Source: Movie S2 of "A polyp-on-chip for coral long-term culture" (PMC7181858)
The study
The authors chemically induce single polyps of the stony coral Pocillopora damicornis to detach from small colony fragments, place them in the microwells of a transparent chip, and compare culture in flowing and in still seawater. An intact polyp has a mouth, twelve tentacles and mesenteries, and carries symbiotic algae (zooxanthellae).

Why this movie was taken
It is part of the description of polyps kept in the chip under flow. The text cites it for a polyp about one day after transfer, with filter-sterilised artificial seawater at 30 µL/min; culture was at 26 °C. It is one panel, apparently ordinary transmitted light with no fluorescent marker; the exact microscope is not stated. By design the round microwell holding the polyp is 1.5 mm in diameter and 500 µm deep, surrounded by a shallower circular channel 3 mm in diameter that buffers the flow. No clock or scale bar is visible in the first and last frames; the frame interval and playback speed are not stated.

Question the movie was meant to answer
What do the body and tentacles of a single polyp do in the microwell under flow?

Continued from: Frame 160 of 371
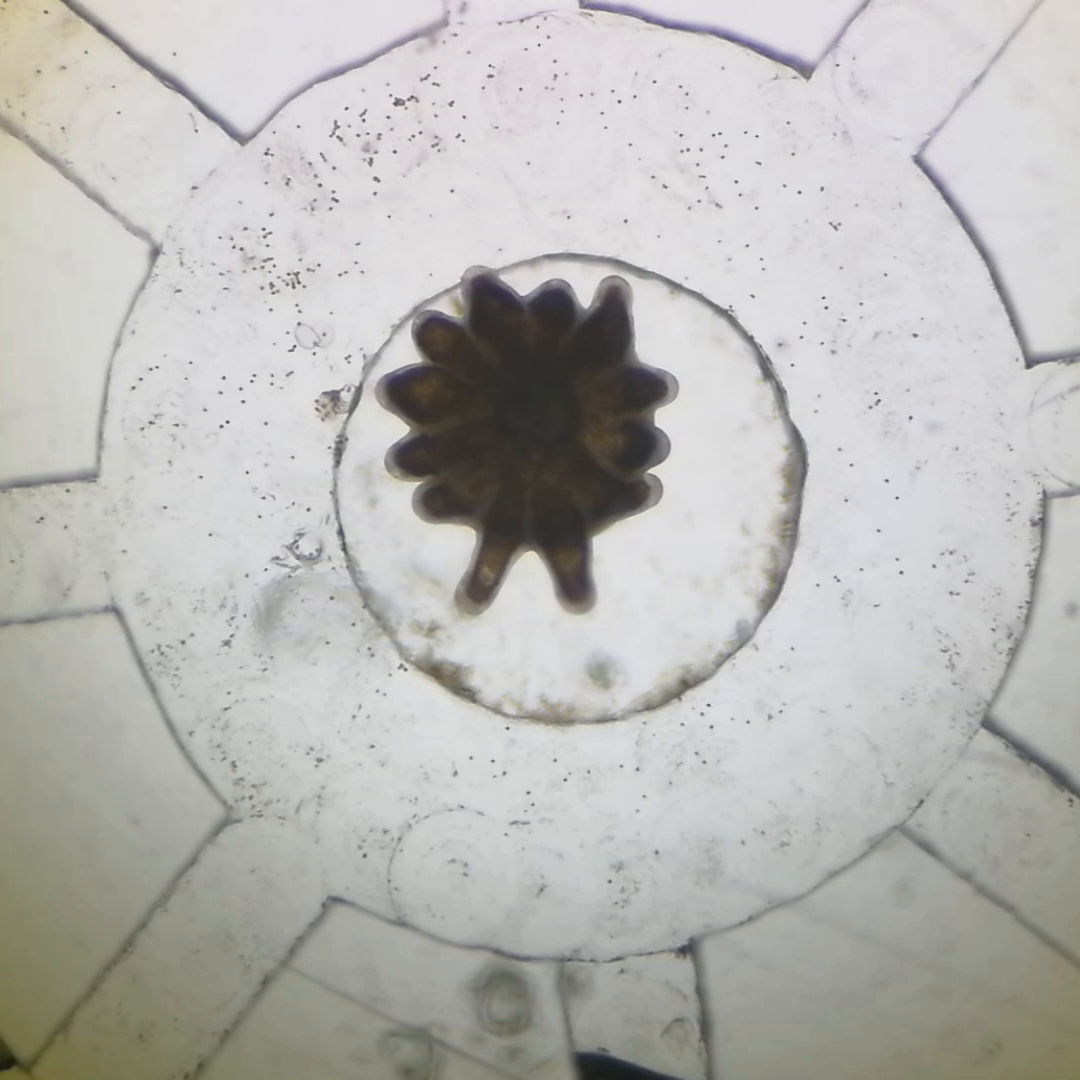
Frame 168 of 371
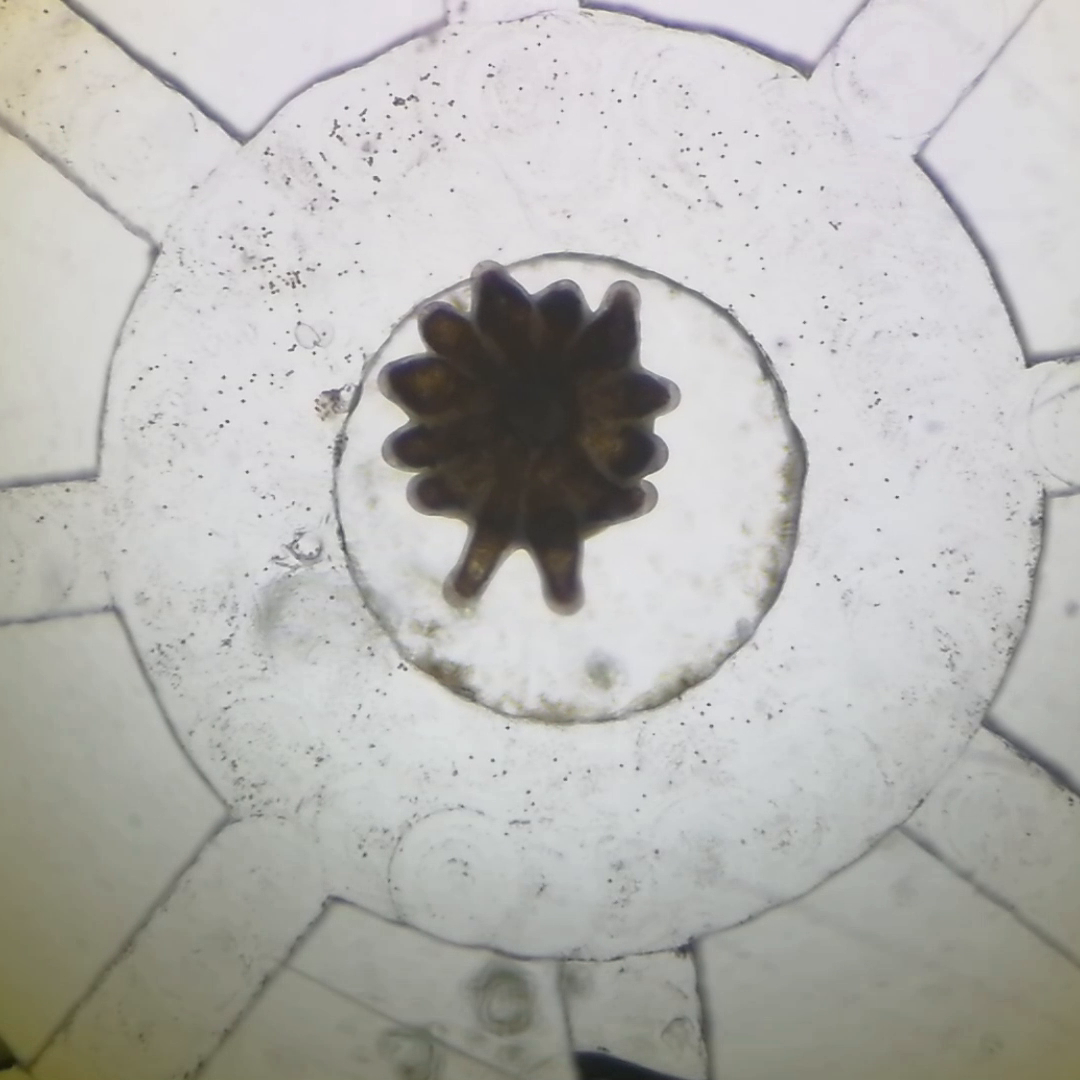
The polyp keeps turning clockwise as one body and has picked up slightly, covering about 4–5° in 8 frames (roughly 0.5° per frame, against 0.3° over the last stretch). The turn builds gradually, without a jerk. The two long tentacles swing one way while the tips on the opposite side swing the other, by nearly the same angle, so the axis still lies close to the body centre.

The leading tip overlaps the well rim yet slides some 40–50 µm along it, so any contact there is not holding the animal. The rate has now fallen and partly recovered without a visible release. This fits a weak push from cilia or perfusion working against slightly varying drag or mucus contact, although the push itself could vary.

The longitudinal muscles show no clear new action: both long tentacles keep their lengths and separation, and the short ones stay blunt. Turning and posture therefore still look independent.

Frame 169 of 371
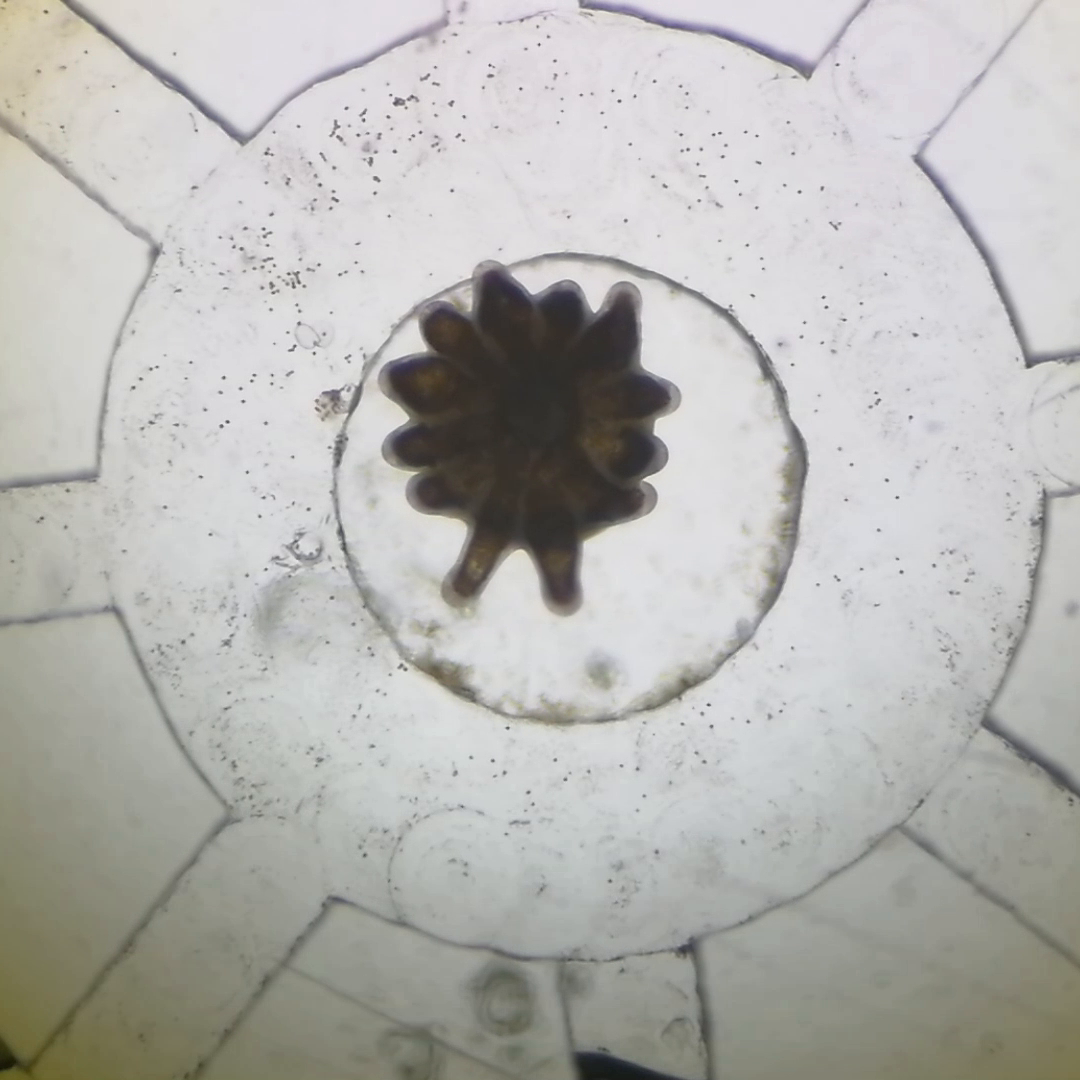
The polyp simply continues its slow clockwise turn over this single frame step, with no visible change in posture. The free tips of the two long tentacles move together by only several micrometres, equivalent to roughly half a degree. The tips near the well wall barely shift, too little to show whether they slid or briefly held. The step is compatible with the recent rate of about 0.5° per frame, but it is close to the limit of measurement and cannot show a new acceleration or pause.

The two long tentacles keep their lengths and separation, and the short ones remain blunt. The longitudinal muscles therefore show no twitch or withdrawal, and the small movement again looks like transport of the whole body, probably by cilia or perfusion, rather than a tentacle stroke.

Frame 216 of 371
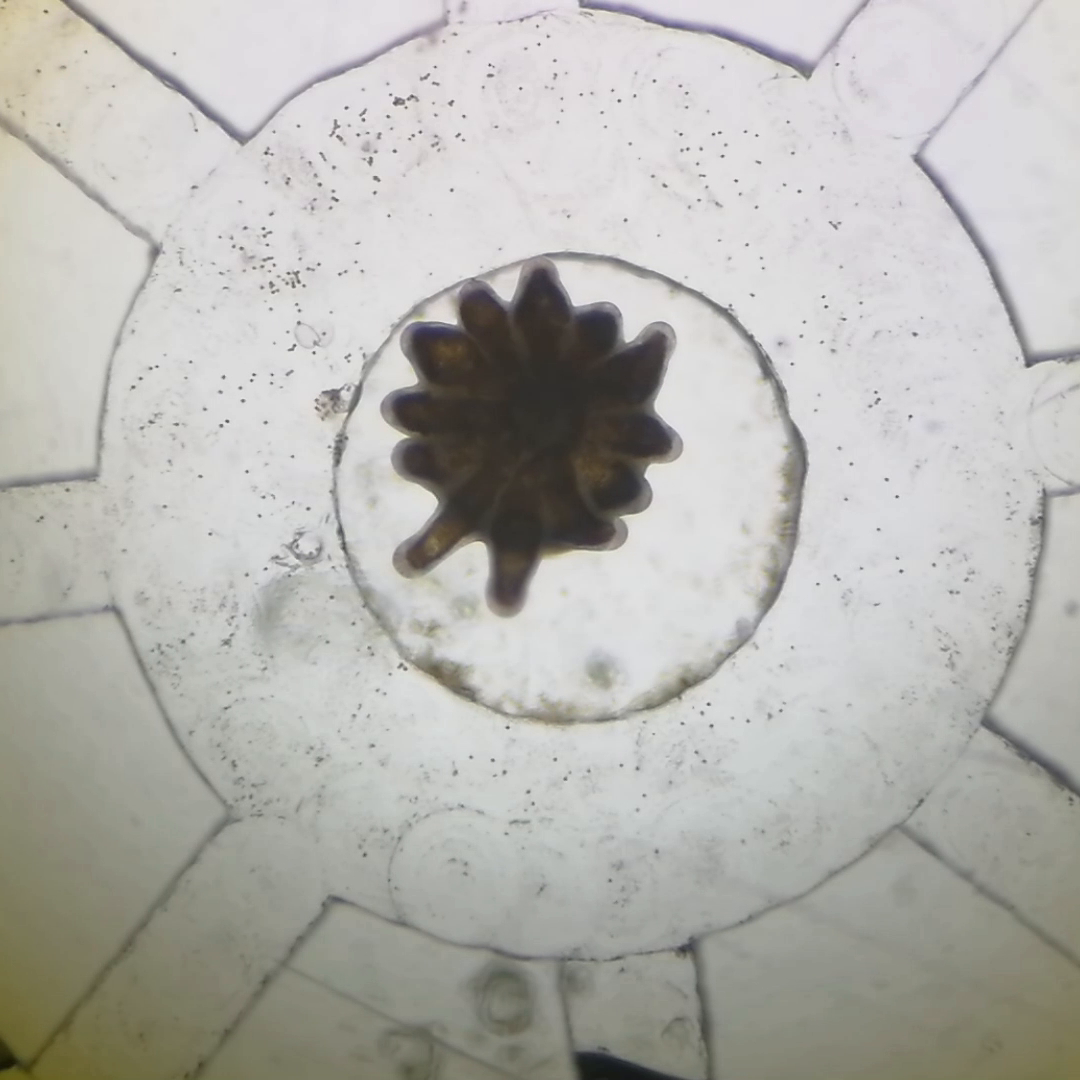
The polyp turns another 18–19° clockwise as a rigid body, its centre hardly moving, but the turning comes in a surge and then a lull. It picks up to about 0.5–0.6° per frame, then falls below 0.2° over the last 15 frames or so, about as slow as when the animal was pivoting on its wall-side tip. Seawater drag should stop a body this size coasting, so the changing speed means that either the push or the resistance is varying.

Resistance is my guess: a protruding tip slides some 0.15 mm along the wall, and mucus or friction there could grip and slip. However, the tips on the wall side overlap the rim less during the lull than before it, so uneven ciliary beating or perfusion remains possible.

The tentacles still show no stroke, bend or withdrawal. The two long ones keep their lengths and an angle of about 33°. The muscles therefore appear to hold a steady posture through both fast and slow phases, so changes in tentacle shape are unlikely to set the pace.

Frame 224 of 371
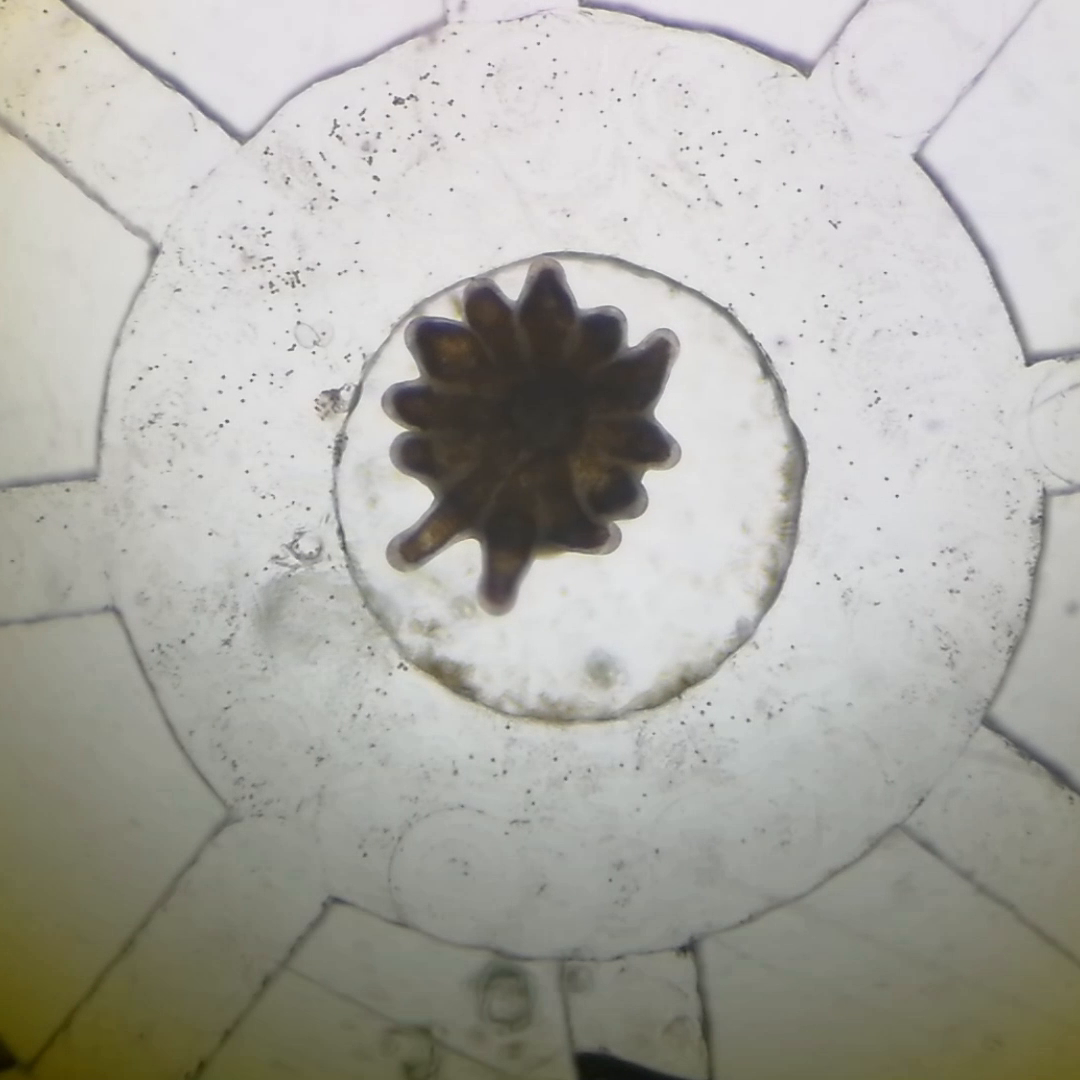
The polyp resumes its clockwise turn after the lull, rotating about 3° as one body in 8 frames. That is roughly 0.35–0.4° per frame, faster than the 0.2° before but still below the earlier surge. The steps add up evenly, with no jump that would mark a sudden release. The two long tentacles and the tips on the opposite side move through similar angles, so the axis stays near the body centre.

The tip closest to the well wall slides about 30 µm along it, so any contact there still slips. A smooth recovery fits a gradual change in drag or mucus contact, but equally a modest change in ciliary beating or perfusion. It does not favour my grip-and-slip guess.

The two long tentacles keep their lengths and their roughly 32° separation, and the short ones stay blunt. The longitudinal muscles therefore show no new action, and the polyp again changes speed without a tentacle stroke.

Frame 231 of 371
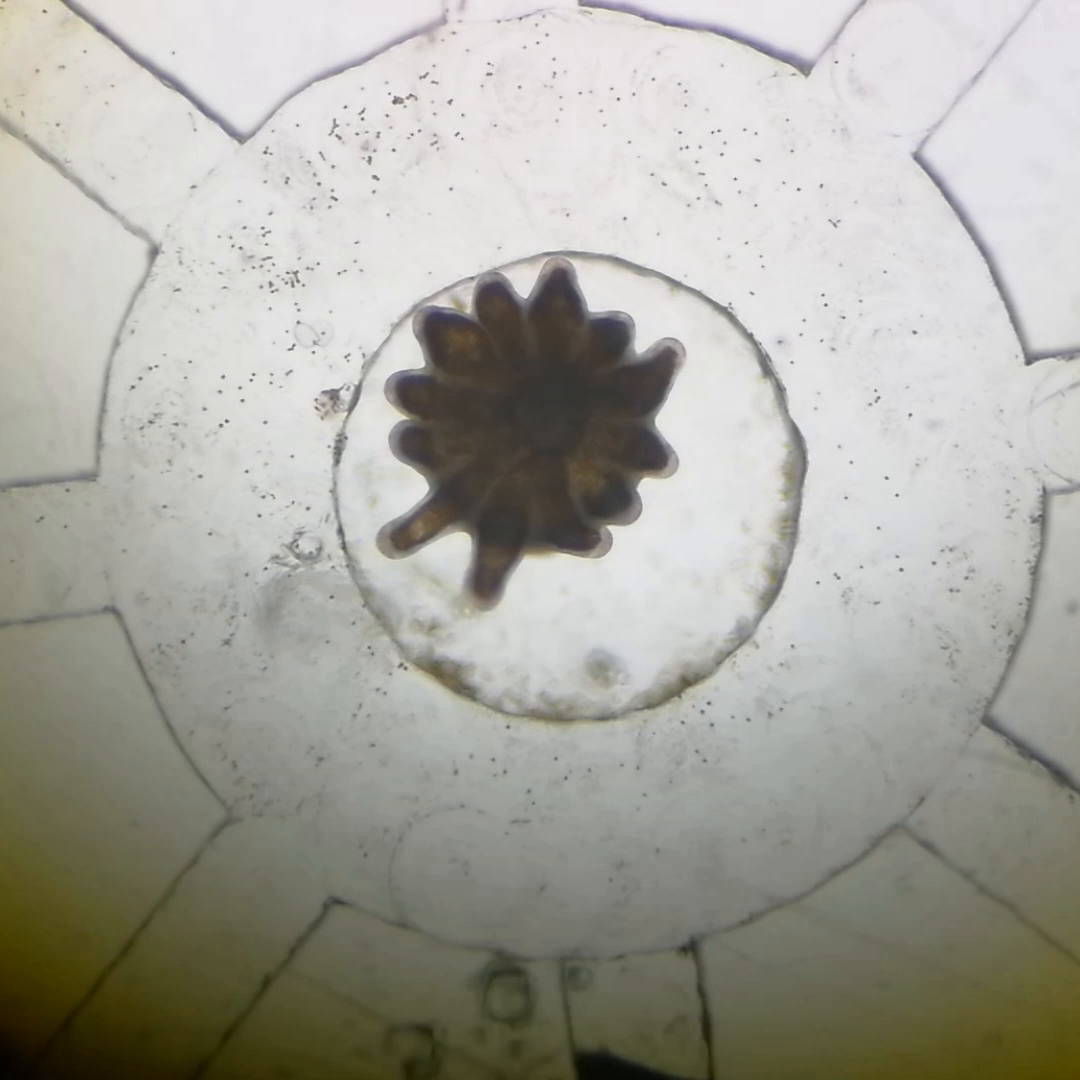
The polyp speeds up again in its clockwise turn, rotating about 4–5° as one body in 7 frames. At roughly 0.6° per frame it is back near the pace of its earlier surge, so the recovery that followed the lull has continued. The turn builds gradually, and the long tentacles and the tips opposite them sweep through similar angles, keeping the axis near the body centre.

The tip nearest the well wall slides about 35 µm along it while staying just as close to the rim. Faster turning therefore does not require visible separation from the wall. Mucus drag there could have eased without the gap changing, or the push from cilia or perfusion could have risen. Neither is visible here.

The two long tentacles keep their lengths and spacing, and the short ones stay blunt. The longitudinal muscles appear to maintain posture, without tentacle strokes powering the faster turn.

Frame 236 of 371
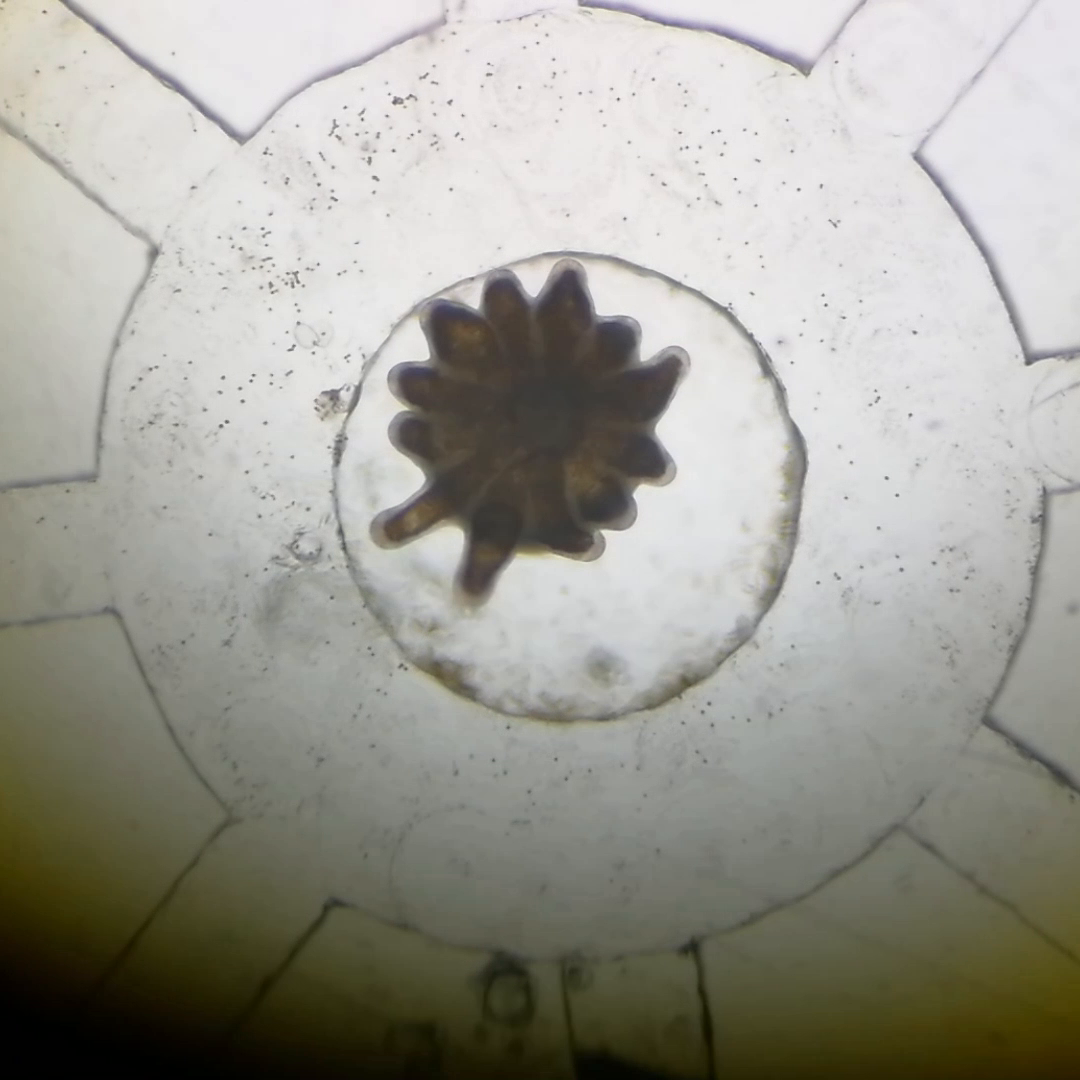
The polyp is still gaining speed, rotating clockwise by about 4° as one body in 5 frames. At roughly 0.8° per frame, it now turns faster than in the recent surges and close to its average rate while breaking out of its pivot, although measurement error is appreciable over so short an interval. The long tentacles and the tips opposite them move through similar angles in opposite directions, so the axis stays near the body centre.

The tip nearest the well wall slides about 35 µm with no clear change in its gap from the rim. The balance between the push and the drag has therefore shifted further toward turning without visible detachment. Stronger ciliary beating or perfusion, or easing mucus drag, could each do this.

The longitudinal muscles still appear to hold posture: the two long tentacles keep their lengths and separation, and the short ones stay blunt. No tentacle stroke accompanies the acceleration, further evidence that shape changes do not drive it.

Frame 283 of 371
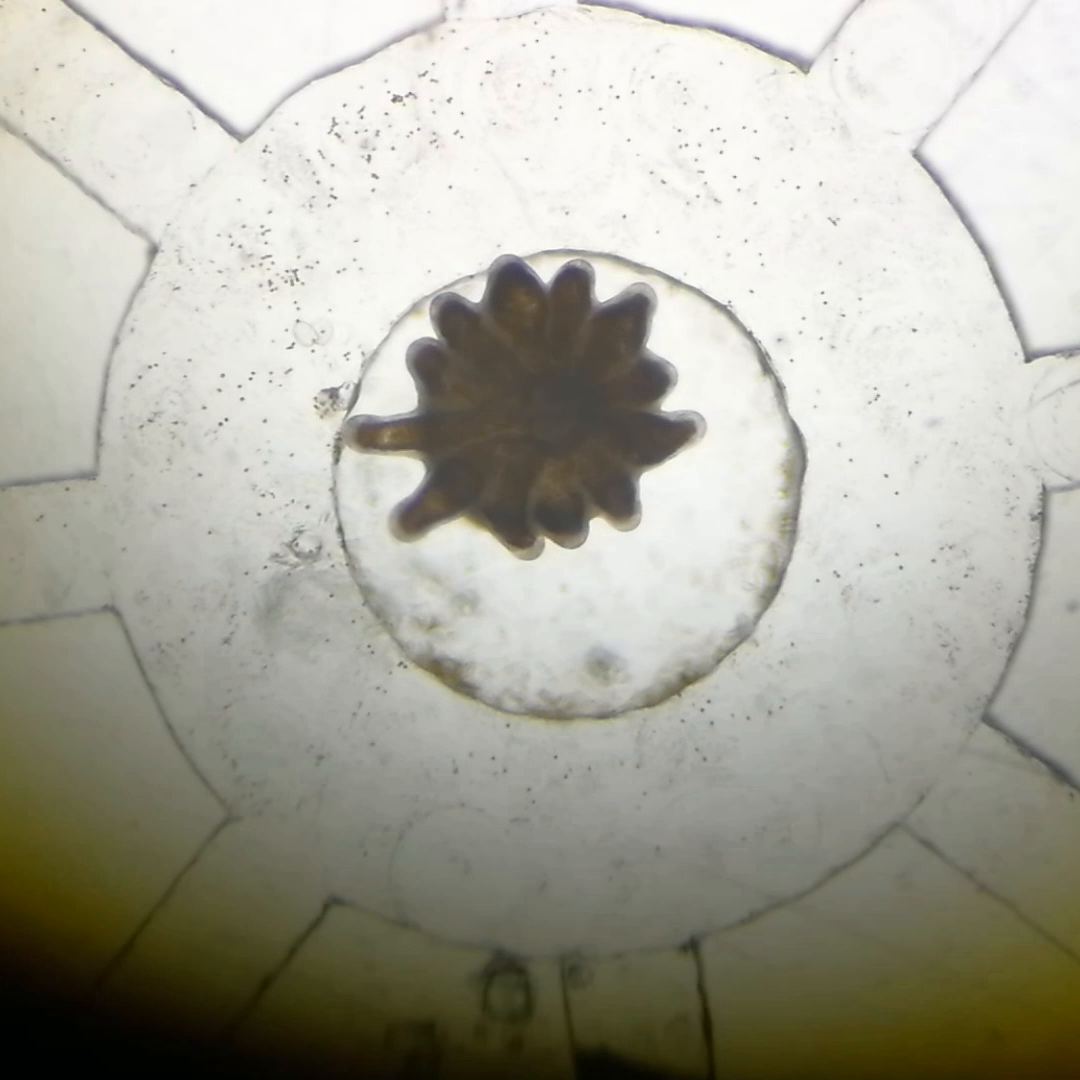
The polyp carries on turning clockwise as one body, by about 29°, but does not sustain its acceleration. It turns at roughly 0.8–0.9° per frame for the first 16 frames or so, then at about half that, with perhaps a small recovery at the end. Tips all round the body sweep through similar angles, so the axis stays near the centre.

The slowing begins as the slim long tentacle swings close to the well wall, and its tip now meets or overlaps the rim. Narrowing the seawater gap there, or dragging mucus along the wall, would add resistance. That is still a guess: the tip keeps sliding even at the rim, and a weaker push from cilia or perfusion would look the same.

The slim tentacle neither buckles nor withdraws as it reaches the wall, so any contact triggers no visible contraction. Both long tentacles largely keep their lengths and separation and the short ones stay blunt, consistent with muscles holding posture while the body is carried round.

